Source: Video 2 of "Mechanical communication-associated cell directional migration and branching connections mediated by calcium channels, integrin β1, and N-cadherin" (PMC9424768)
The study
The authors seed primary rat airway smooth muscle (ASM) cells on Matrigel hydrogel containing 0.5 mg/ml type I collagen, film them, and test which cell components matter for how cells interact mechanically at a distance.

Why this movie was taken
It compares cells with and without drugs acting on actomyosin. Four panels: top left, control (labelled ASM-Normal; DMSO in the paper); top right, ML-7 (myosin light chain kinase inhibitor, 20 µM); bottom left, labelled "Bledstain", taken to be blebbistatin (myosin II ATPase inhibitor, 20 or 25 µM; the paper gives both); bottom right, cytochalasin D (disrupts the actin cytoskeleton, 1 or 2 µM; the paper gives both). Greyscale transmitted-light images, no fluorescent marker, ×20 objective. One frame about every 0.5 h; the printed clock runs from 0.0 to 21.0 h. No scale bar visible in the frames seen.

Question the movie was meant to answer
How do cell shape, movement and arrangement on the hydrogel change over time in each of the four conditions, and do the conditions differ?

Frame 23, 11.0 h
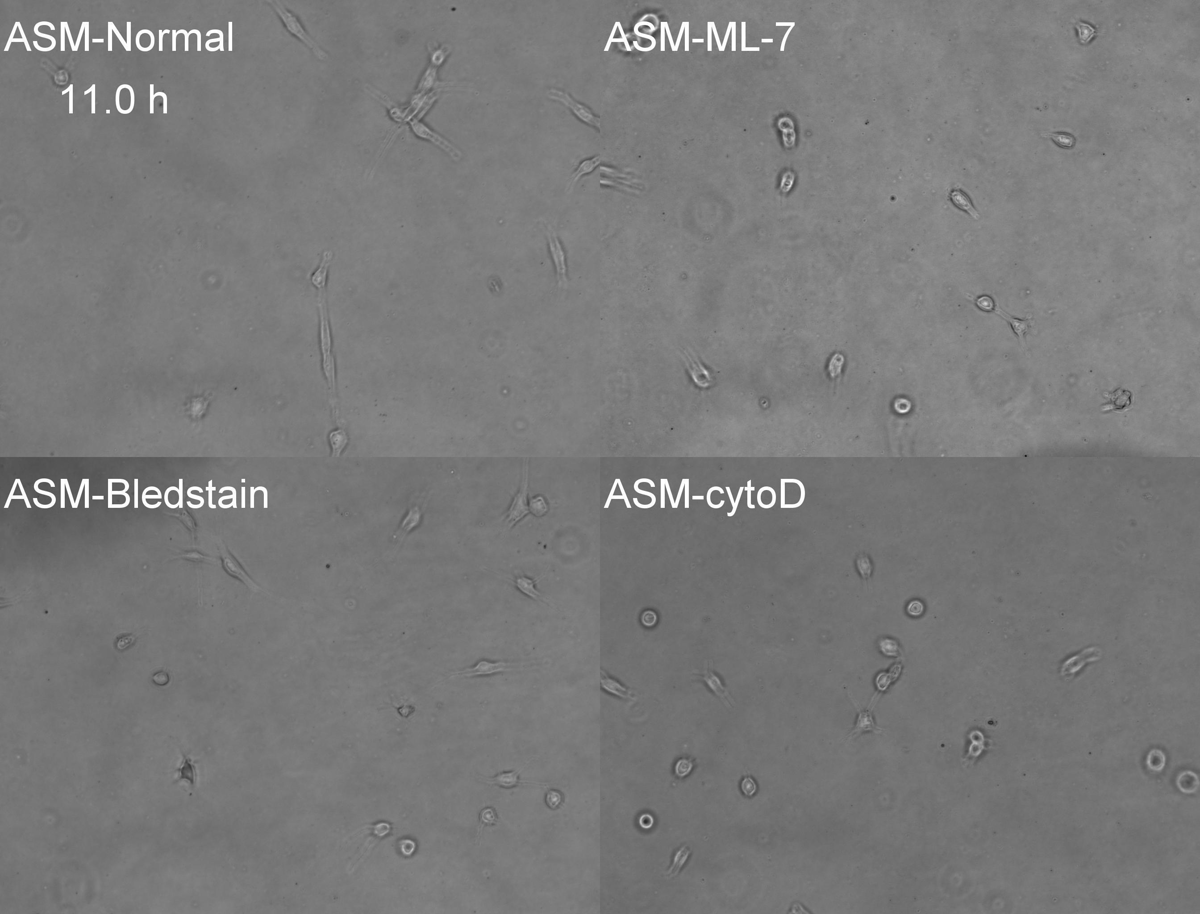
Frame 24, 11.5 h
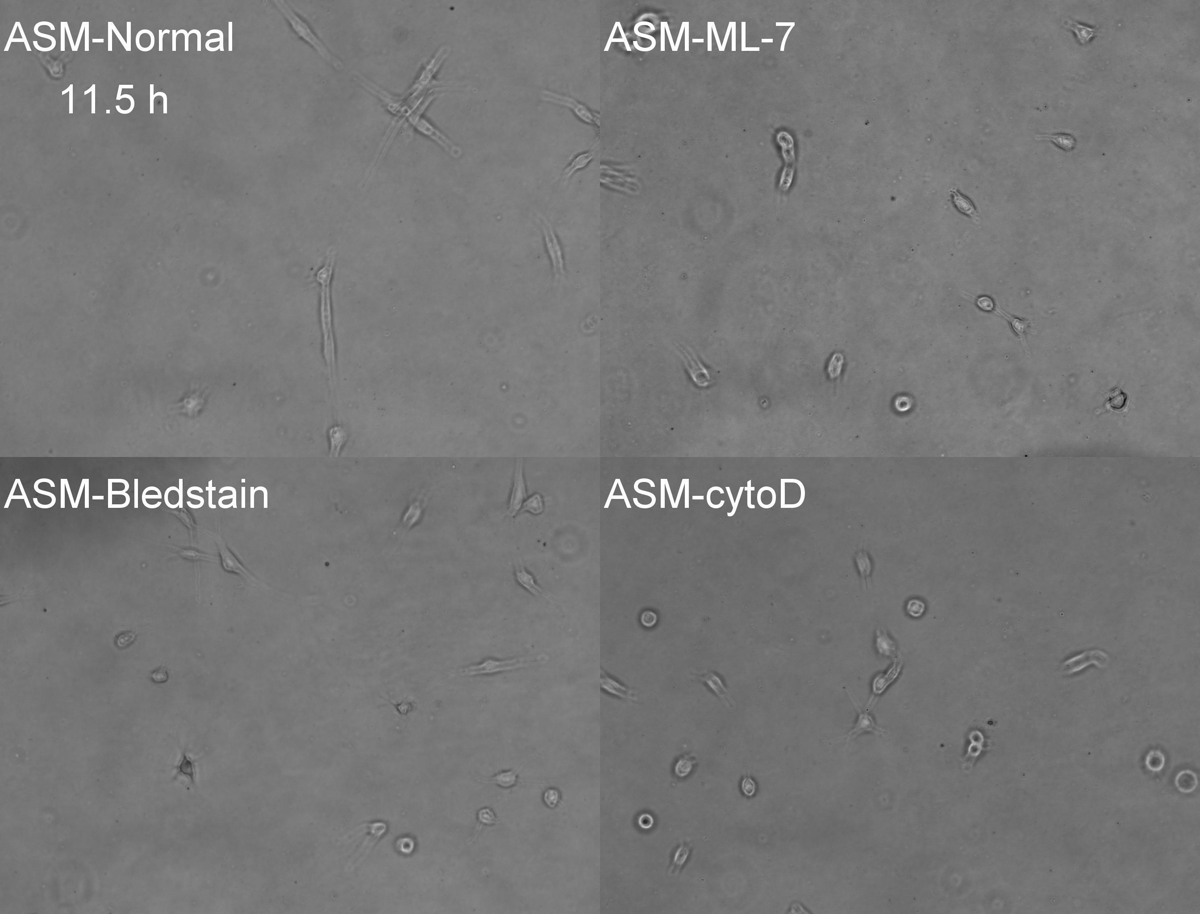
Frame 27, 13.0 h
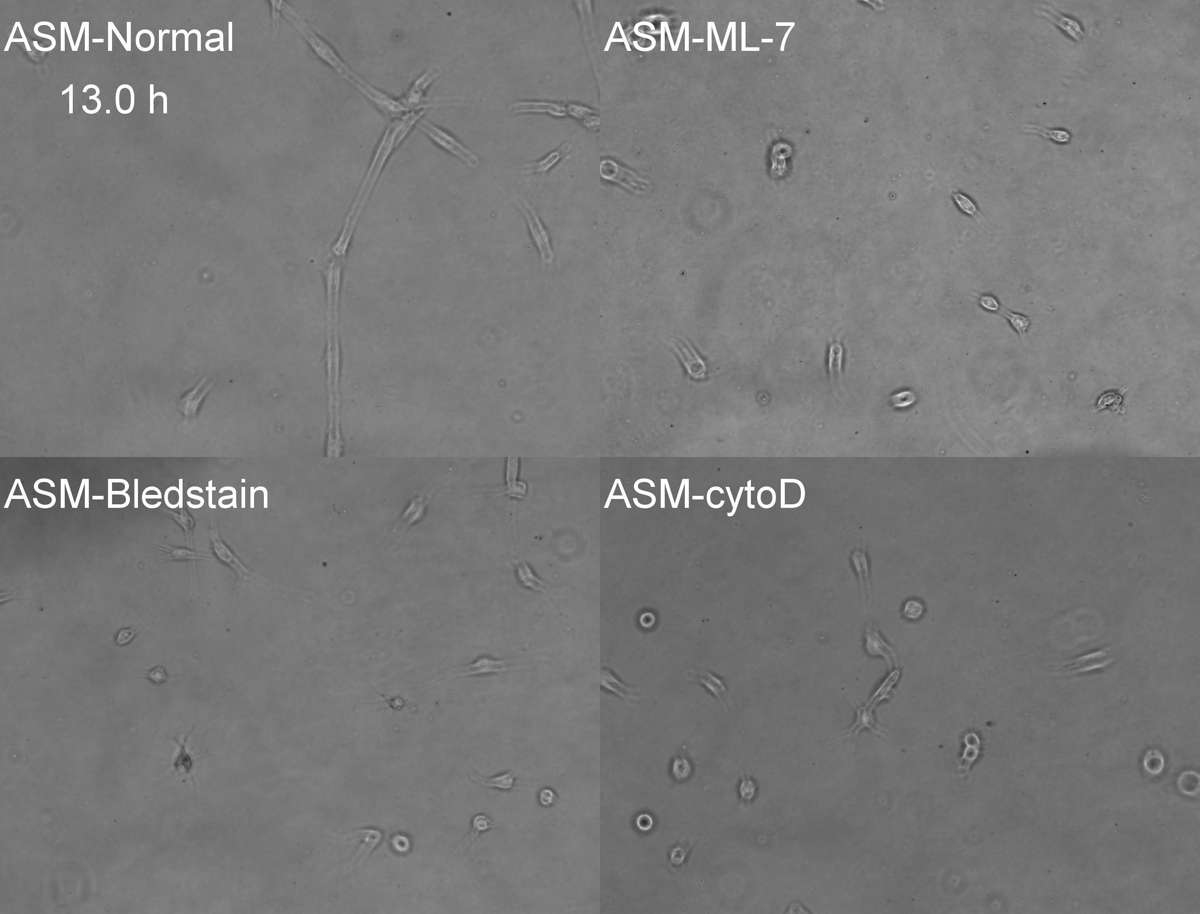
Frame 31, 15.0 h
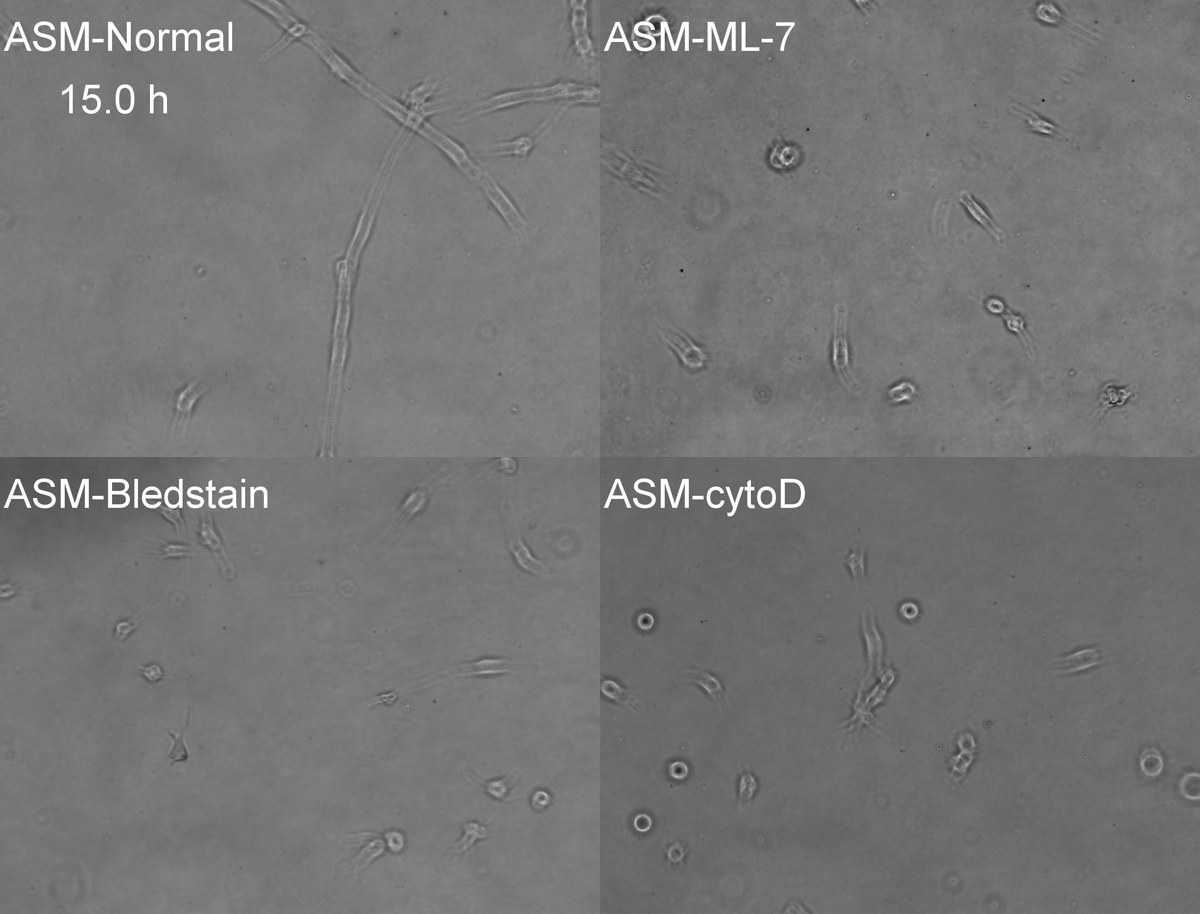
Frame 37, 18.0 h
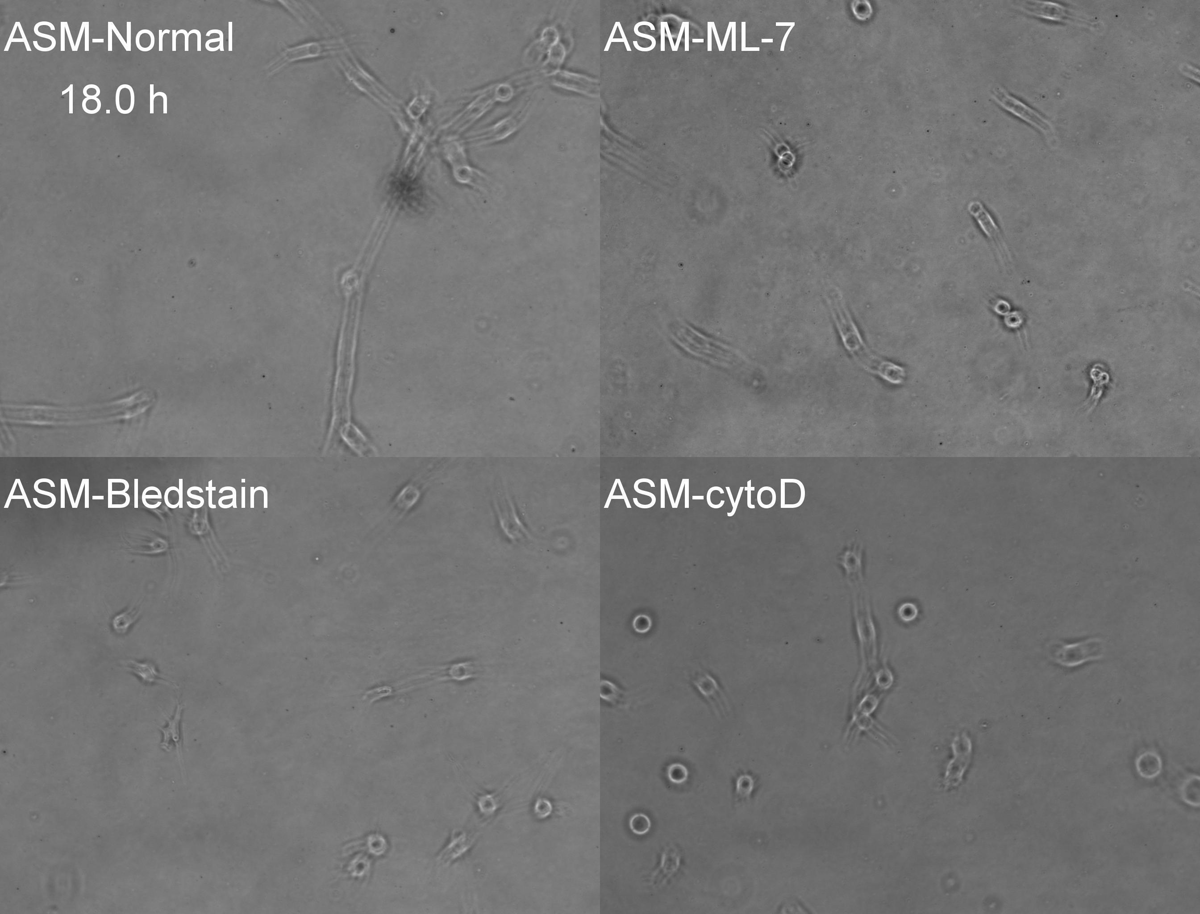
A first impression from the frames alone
ML-7 contacts tend to end as rounded, compact clusters, control contacts as elongated end-to-end cords. Seen: three ML-7 groups first elongate or bridge, then compact after contact. The three-body chain of 11.5 h is a clump by about 13 h. The bridged pair is two touching round bodies by 17.0 h. The spindle and oval, linked at 16.0 h, are rounded and touching by 20.0 to 20.5 h. Control cells that meet mostly stay elongated and line up. Expectation: less myosin activation should weaken compaction, not favour it. Inference: with poor matrix anchorage, cell-cell adhesion plus residual tension may win, so the drug may change what contact leads to more than whether contact forms. Exceptions: the spindle reaching the pair at 19.0 h stays long, and some control cells round beside the junction. This goes beyond counting how many cells join.

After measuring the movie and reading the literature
Most ML-7-treated contacts clump; untreated ones sometimes do
In one filmed field, 4 of 6 contacts between airway muscle cells given the drug ML-7 ended as small clumps, but untreated cells also clumped at times and in other movies stayed in dense knots, so an effect of the drug is not established.

The tests that would decide this cannot be run on one ML-7 field: replicates, blinded and matched pair scoring, and adhesion or tension readouts. The check that could be run, controls in other movies, came out against a simple rule.

Smooth muscle cells on soft Matrigel-collagen gel reach for one another and build cords. The first reader proposed that with ML-7, which blocks myosin light-chain kinase, contacts end as clumps, while control contacts end as cords.

The clumps are there. Body centres of the bridged pair close from 66 px at 9 h to 15 px at 17 h; the spindle and oval from about 75 px at 16 h to 12 px at 21 h; the triplet's third cell from 52 to 13 px between 11 and 13 h. A fourth clump forms by 5 h. In all, 4 of 6 ML-7 contacts are compact at the end. Single ML-7 cells are elongated, so the drug does not round every cell. The closure is not produced by the refocus at frames 38-39.

Several things count against the contrast. Two ML-7 contacts stay long. About 1 of 9 control contacts is compact at the end, but about 4 of 9 were compact at some time: an early pair closes from 52 to 13 px by 3.5 h and later opens, and a column collapses between 15 and 18.5 h and only partly reopens. The difference in final state is weak (two-sided P about 0.09, contacts not independent). Control panels in Video4 and Video5, 2 of 2 viewed closely, form dense star-shaped knots that last to the end. Blebbistatin does not give durable clumps: its bridge ends at 55 px and an overlapped pair parts.

I therefore favour local circumstances over a drug effect: three of the four ML-7 groups met while still round, and the control field happened to build a many-armed junction that can pull cells long. This is inferred. A narrower possibility, that ML-7 slows re-extension after compaction, is not excluded: 0 of 4 compact groups fully reopened, but only 2 were followed for 8 h or more, and one had begun to open. The proposed cause, adhesion winning over anchorage, is untested, and losing N-cadherin also gives clusters.

The paper reports reduced migration and shorter branches with ML-7, not contact outcome. Clusters replacing branches are published here for N-cadherin and alpha-catenin knockdown, and contractile condensation on Matrigel is known. What is left as new is a description of six contacts in one field.

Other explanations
1. ML-7 reduces re-extension after compaction (25%). FOR: 0 of 4 compact ML-7 groups fully reopened, while of 3 compact control sites about 2 reopened (early knot; lower-right junction cell, judged partly across the refocus) and 1 partly. AGAINST: only 2 of the 4 ML-7 groups were followed 8 h or more, one about 4 h, one about 1 h; triplet A begins to open; control knots in Video4 and Video5 persist; blebbistatin does not reproduce it: its bridge shortens 109 to 55 px without ending compact, and an overlapped pair parts to 33 px.
2. Pure chance in 6 versus about 9 linked contacts (20%). FOR: two-sided P about 0.09 even if contacts were independent. AGAINST: four separate groups agree.
3. Sick or dying cells (7%). FOR: dark lobed clump D; one body of pair B no longer resolved at 21 h. AGAINST: processes grow from triplet A at 19-21 h. No viability dye.
4. Focus artefact (3% for spacing; real for outlines before frame 39).

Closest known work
NEAREST: PMC9424768 (source, opened): same cells and gel; N-cadherin siRNA gives clusters instead of branches; ML-7 shortens branches. Left as new: only the time course of 6 ML-7 contacts, 4 of which end compact.
PMC11118126 (opened, passages): same system, alpha-catenin siRNA gives unstable branches and more clusters; differs in target.
PMC6834294 (opened, passages): several cell types on Matrigel condense into denser clusters, isolated clusters form at low density, blebbistatin or Y27632 slows the process. Same: contractile compaction is ordinary. Differs: no ML-7; inhibition slows compaction, which runs against a drug that favours it.
Five searches ran (a sixth was refused for lack of calls); none showed ML-7 turning cords into clumps. They cover titles and abstracts of open papers only.

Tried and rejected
Aspect ratio over frames 22-38: rejected because of defocus rings; used centre spacing, and outlines only at frames 40 and 43. That segmentation merges touching cells and picks up label text and control debris, so only single bodies or whole groups were used. Refined spacings under about 10 px are unreliable because the two centres attract each other. The 14 px ML-7 shift at frame 39 is not trusted, since contrast changed. Rejected: 'ML-7 rounds all cells' (single cells are long). Rejected: 'controls do not compact'. Not supported: 'low myosin activity in general gives clumps' (blebbistatin). Cytochalasin D is mixed: one pair touching early stays compact to about 18.5 h while a four-cell chain stays a chain.

